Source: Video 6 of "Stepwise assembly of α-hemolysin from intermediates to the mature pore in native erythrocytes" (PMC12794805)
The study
The authors add purified recombinant α-hemolysin, a small pore-forming toxin, to host cells (rabbit red blood cells and human HL-60 cells). They use light microscopy to follow the cells and cryo-EM to examine the toxin's structure in the cellular environment.

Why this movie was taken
It is one of several live recordings of red blood cells treated with the toxin, made to examine cell shape and the plasma membrane more closely. The cells were washed from rabbit blood. The frames are greyscale and look like transmitted light; the paper has a matching bright-field figure panel, but does not state the mode for this file. No fluorescent marker is evident, although other recordings in the study use the membrane dye Nile red. Single small field, 76 by 74 pixels, no labels. Toxin dose for this movie, time of addition, frame interval and scale are not given. The file has 1284 frames.

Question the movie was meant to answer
What, if anything, happens to the shape, outline and appearance of red blood cells in the presence of the toxin, and when in the recording?

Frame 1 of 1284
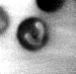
A rabbit red blood cell is essentially a membrane bag of concentrated haemoglobin, with no nucleus or organelles. A spectrin–actin skeleton under the bilayer, surplus membrane area and ion pumps that hold volume down normally keep it a flexible biconcave disc. α-Hemolysin tests that balance. From other work, its monomers bind the membrane, with ADAM10 as a high-affinity receptor, and assemble into heptamers that insert a pore about 1.5 nm wide. Such a pore passes ions and small solutes but retains haemoglobin, so the trapped protein draws in water and the cell can swell until it lyses. Calcium entry could also remodel the skeleton and membrane.

Here the central cell still looks intact: its outline is smooth and nearly circular, without visible spikes or blebs, and its dark body against the paler medium suggests that it retains its haemoglobin. Its paler region is a curved, U-shaped band rather than a central disc, so the membrane is probably dimpled or folded, making the cell thinner there; that would mean it is not yet a fully swollen sphere. Toxin may already be bound, since its time of addition is unknown. The much darker and paler neighbours, both cut off by the field edge, may differ in thickness, focus or state.

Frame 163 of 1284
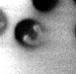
The central cell has become strongly lopsided while apparently keeping most of its haemoglobin. The rim beside the closed end of the U-shaped band pales unsteadily: it dims from about frame 61, fades clearly around frame 97, partly returns by frame 121, then fades until it nearly merges with the medium, while the opposite side darkens. Lysis would be expected to pale the whole body for good as haemoglobin escaped, so this looks more like a redistribution of cell thickness. The cell is probably tilting back and forth, though it could also be deepening its fold into an asymmetric cup.

The fold itself is pliable: its band narrows early, then broadens again, as expected of a membrane that still has slack. The outline shows no clear enlargement, spikes or blebs, so osmotic swelling is not yet evident. Toxin-driven ion entry could be reshaping the cell, but simple rolling would look similar. The medium beside the fading rim darkens only slightly, so contrast explains little of the loss, but a focus change could contribute and a membrane breach cannot be inferred.

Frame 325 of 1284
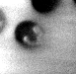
The central cell is rocking or flexing while its membrane still holds haemoglobin. The faded rim returns as a complete dark border around the U-shaped band by frame 217, fades again most strongly around frame 271, when the dark body looks more compact, then partly recovers. Haemoglobin lost through a breach would not come back, so this reversal argues against lysis. It also corrects the earlier suggestion of a deepening asymmetric cup: the lopsidedness is at least partly a passing change of tilt or focus.

The fold keeps roughly the same orientation throughout, so the cell is not spinning in the plane. One end of the fold is now a broader, rounded pale patch and the other a small bright spot, perhaps a slight local reshaping of slack membrane. With no sustained enlargement, spikes or blebs, pore-driven swelling is still not evident. Pores could already be present if the cell's pumps and spare membrane area are compensating, but the frames cannot show this.

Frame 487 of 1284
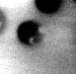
The central cell is becoming more compact and probably rounding toward a sphere, using up the slack membrane that formed its fold. The earlier rocking brings the complete rim back once more, briefly, around frame 331; from about frame 350 the rim stays mostly faded, with no comparable return. From about frame 433, the dark body fills most of the outline and the U-shaped fold is reduced to two pale spots, one notching the edge, beside a small grey lobe. The cell is now about a fifth narrower than at the start and its body darker, as expected if haemoglobin is gathered into a thicker shape rather than escaping.

My earlier notes relied too heavily on enlargement as the sign of swelling: a dimpled cell taking up water can thicken and narrow as it rounds. Ion entry through toxin pores could drive this, and calcium-induced skeletal remodelling could contribute; a narrower outline would also fit water loss, which one projected view cannot separate from rounding. Tilt or changing contrast remains possible. The lobe may be residual fold or an early protrusion, but there is no evidence of lysis.

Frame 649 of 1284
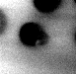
The central cell is holding its compact, rounded form while the side that carried the fold fills out into a haemoglobin-containing lobe. The notch in its edge persists until about frame 541, shallows by frame 568 and is largely gone by frame 595. The lobe then darkens and projects farther, giving the cell a blunt, lopsided outline by frame 649. The remaining pale spot shifts to the margin between body and lobe, so it is probably the last cleft of the fold.

Because the dark body has stayed round rather than reverting as it did during the earlier rocking, a lasting shape change now looks more likely. The lobe's darkening suggests that it is thickening with cytoplasm, perhaps as water entry unfolds slack membrane or as calcium loosens the skeleton locally; tilt could contribute. The lobe remains broadly joined to the body, so it is not a shed vesicle, and the body's sustained darkness gives no sign of lysis. The neighbour beside its rounded side also loses its pale patch, but it is too cropped to establish a shared response.

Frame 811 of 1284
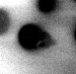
The central cell is now pushing membrane out from its lobe while its rounded body enlarges modestly, the first sign here of both protrusion and possible swelling. Two fine spikes flank a pale gap at the lobe's outer edge by frame 703 and persist at frame 730. By frame 757 they give way to one broad, blunt projection, which lengthens into a pointed tongue by frame 811. Its grey tip is much paler than the body, so it is probably a thin extension holding little haemoglobin. This qualifies my earlier idea that the lobe was simply filling with cytoplasm.

Water entry through pores could expand the body, while calcium entry could weaken spectrin's hold on the bilayer and let slack membrane extend locally. Tilt or focus could exaggerate both changes. The pale cleft survives as a slanted slit, so lobe and body remain incompletely merged. The body stays dark, arguing against lysis, although such saturated darkness would hide a small haemoglobin loss.

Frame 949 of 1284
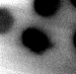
The central cell is shrinking as it draws its projection back into a compact, haemoglobin-rich body with two short points. The pale cleft fades by frame 857 and is gone by frame 880, so lobe and body now look continuous. The broad tongue darkens and then shortens, most clearly after frame 903, leaving a small spike. A second blunt corner forms nearby from about frame 903, and by frame 949 the body is oval and angular.

The modest enlargement I suggested earlier has reversed: the cell's outline now encloses about a sixth less area than at frame 811, and even the smooth side has tightened. Calcium entering through toxin pores could be opening Gardos potassium channels, drawing out salt and water, while skeletal and lipid changes shape the points. A different toxin, E. coli haemolysin, shrinks red cells this way before they swell (PMC3705273); that it happens here is a guess, and tilt could also foreshorten the cell. The whole field darkens, so some of the cleft's loss may be contrast. The body shows no paling that would suggest lysis. The neighbour above occupies more of the field, but drift could explain that.

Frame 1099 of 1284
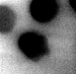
The central cell is becoming crenated on one flank while it enlarges again: it now has three blunt corners on the side that carried the fold, while the opposite side stays smoothly rounded. The longest point thickens by frame 999, then shortens by frame 1024, as a shoulder forms beside it and sharpens into a third corner by frames 1049–1074. The body broadens from oval to squarer and its outline regains most of the area it had lost, so the retraction I described last time was a step in continued remodelling, not a return to a smooth shape. Renewed water entry could be refilling the cell, though a change of tilt could broaden it too.

The flank's edge turns grey between the corners, so the membrane there probably encloses only a thin layer of haemoglobin. Calcium entry through pores could favour such points by disturbing lipid asymmetry and the spectrin skeleton, but tilt could also bring corners into view.

The body stays dark, without evident lysis. The neighbour above, now more visible, is a smooth dark disc without corners, so this shape is not uniform. The evenly grey neighbour barely changes relative to the medium beside it, so it shows no clear haemoglobin loss.

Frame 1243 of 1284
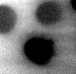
The neighbour above is probably lysing, losing its haemoglobin while its outline stays round. It remains a smooth, saturated dark disc to about frame 1195, begins to lighten around frame 1200, is paler throughout by frame 1219 and evenly grey by frame 1243. The grey neighbour to its side hardly changes relative to the medium beside it, so a field-wide contrast change cannot explain this; the central cell is too saturated to serve as that check. The lysing cell's smooth shape beforehand suggests a swollen sphere with no slack membrane. Pores too narrow for haemoglobin would admit salt and water until the membrane ruptured, leaving a ghost. Saturation could hide an earlier start: the disc had already narrowed slightly before it visibly paled, and then held its width. The grey neighbour resembles this emptying cell, but it lost its pale patch and darkened earlier in the movie, the opposite of haemoglobin loss, so it need not be a ghost.

The central cell is still remodelling: one corner sharpens into a knob by frame 1147, another point recedes by frame 1171, and the flank then fills out. It may be rounding toward the same sphere, but tilt could contribute and it shows no lysis.

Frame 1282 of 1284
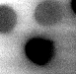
The neighbour above keeps emptying after its probable rupture, and the loss is slowing: it pales clearly up to about frame 1263, then only slightly by frame 1282. Haemoglobin leaking down a shrinking gradient would do this. Haemoglobin is too wide for the toxin's pore, so it probably leaves through a larger tear in the bilayer; in osmotically lysed red cells, a single hole of 10–20 nm radius has been reported (PMC10097772). The ghost stays round and keeps nearly the same width as it empties, perhaps supported by its remaining spectrin skeleton, so it is not collapsing.

The grey neighbour to the side hardly changes relative to its medium, which argues against a field-wide brightening. It is now the darker of the two, most clearly against its own surroundings, so it probably still holds more haemoglobin. The movie cannot say whether it is intact or partly emptied.

The central cell loses its small flank point by about frame 1256 and keeps one blunt corner on a smoother outline. It stays dark to the end, so these cells reach lysis at different times, if this one does at all.

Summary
A red blood cell is a haemoglobin-filled membrane bag whose shape depends on volume, spare membrane and the spectrin skeleton. From other work, α-hemolysin pores pass ions and small solutes but not haemoglobin, so water follows and the cell swells. Calcium entry may also disturb the skeleton and lipids.

The central cell begins with a smooth outline and a U-shaped fold. It rocks or flexes reversibly until about frame 340, then becomes compact and dark from about frame 433, roughly a fifth narrower than at the start. The fold's flank fills into a lobe (frames 568–649), extends a thin tongue (757–811), then retracts it (after 903). That flank carries three blunt corners by frames 1049–1099 and smooths to one by the end. Meanwhile the outline enlarges to about frame 830, shrinks to about frame 949 and enlarges again, ending nearly as large as at the start. The cell shows no lysis.

The smooth, round neighbour above it begins to pale around frame 1200, pales steadily to about frame 1260 and then more slowly to frame 1282, while staying round. This is probably haemoglobin escaping after rupture.

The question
The movie answers the question partly. It shows that red cells in this preparation can change shape and lose contents, at different times. The central cell loses its fold and becomes compact (frames 433–595), protrudes (703–811), becomes angular (903–1099) and partly smooths (1147–1282), with its dark body retained. The neighbour's paling from about frame 1200 is the clearest event: the unsaturated grey cell beside it keeps its darkness relative to the medium, so field-wide brightening cannot explain it. Saturation could hide an earlier start.

The movie cannot show that toxin caused these changes. It has no untreated control, pre-toxin baseline, known addition time or real time scale, and the control among the study's companion movies is an HL-60 cell, not a red cell. Tilt and focus also complicate the shape changes, and neither pores nor membrane tears are visible.

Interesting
1. The central cell's remodelling stays on the flank that carried the fold, while its opposite side remains smooth. Folded cells in two companion recordings of treated red cells (Videos 4 and 5) also become compact and push a projection out from the fold's side. Spare membrane or weakened spectrin attachment may be concentrated there. I am moderately sure of the pattern, less of the cause, since tilt contributes. Three-dimensional imaging of membrane and spectrin, with and without calcium, would test it.

2. The central cell's outline first loses over a third of its area, then regains nearly half of what remained by the end, with one contraction between about frames 830 and 949. Rounding, water loss and later osmotic swelling could combine to give this. Red cells shrink before they swell and lyse with E. coli haemolysin, through calcium-activated potassium and chloride channels (PMC3705273), and after electroporation (PMC10097772). I am fairly sure of the size changes, but not of volume, because thickness is hidden by saturation and tilt. Volume imaging with a Gardos blocker or calcium removal would separate these.

3. An evenly grey, round cell need not be a ghost. Here the side neighbour lost a pale patch and darkened before staying grey, and in Video 5 an evenly grey cell held steady for about 280 file frames, then faded nearly into the medium. Grey cells may differ in thickness, haemoglobin content or illumination. I am fairly sure that grey is not proof of lysis, but not what sets it. Absorbance at haemoglobin's Soret band with fluorescent dextrans in the medium would tell intact, leaking and resealed cells apart.

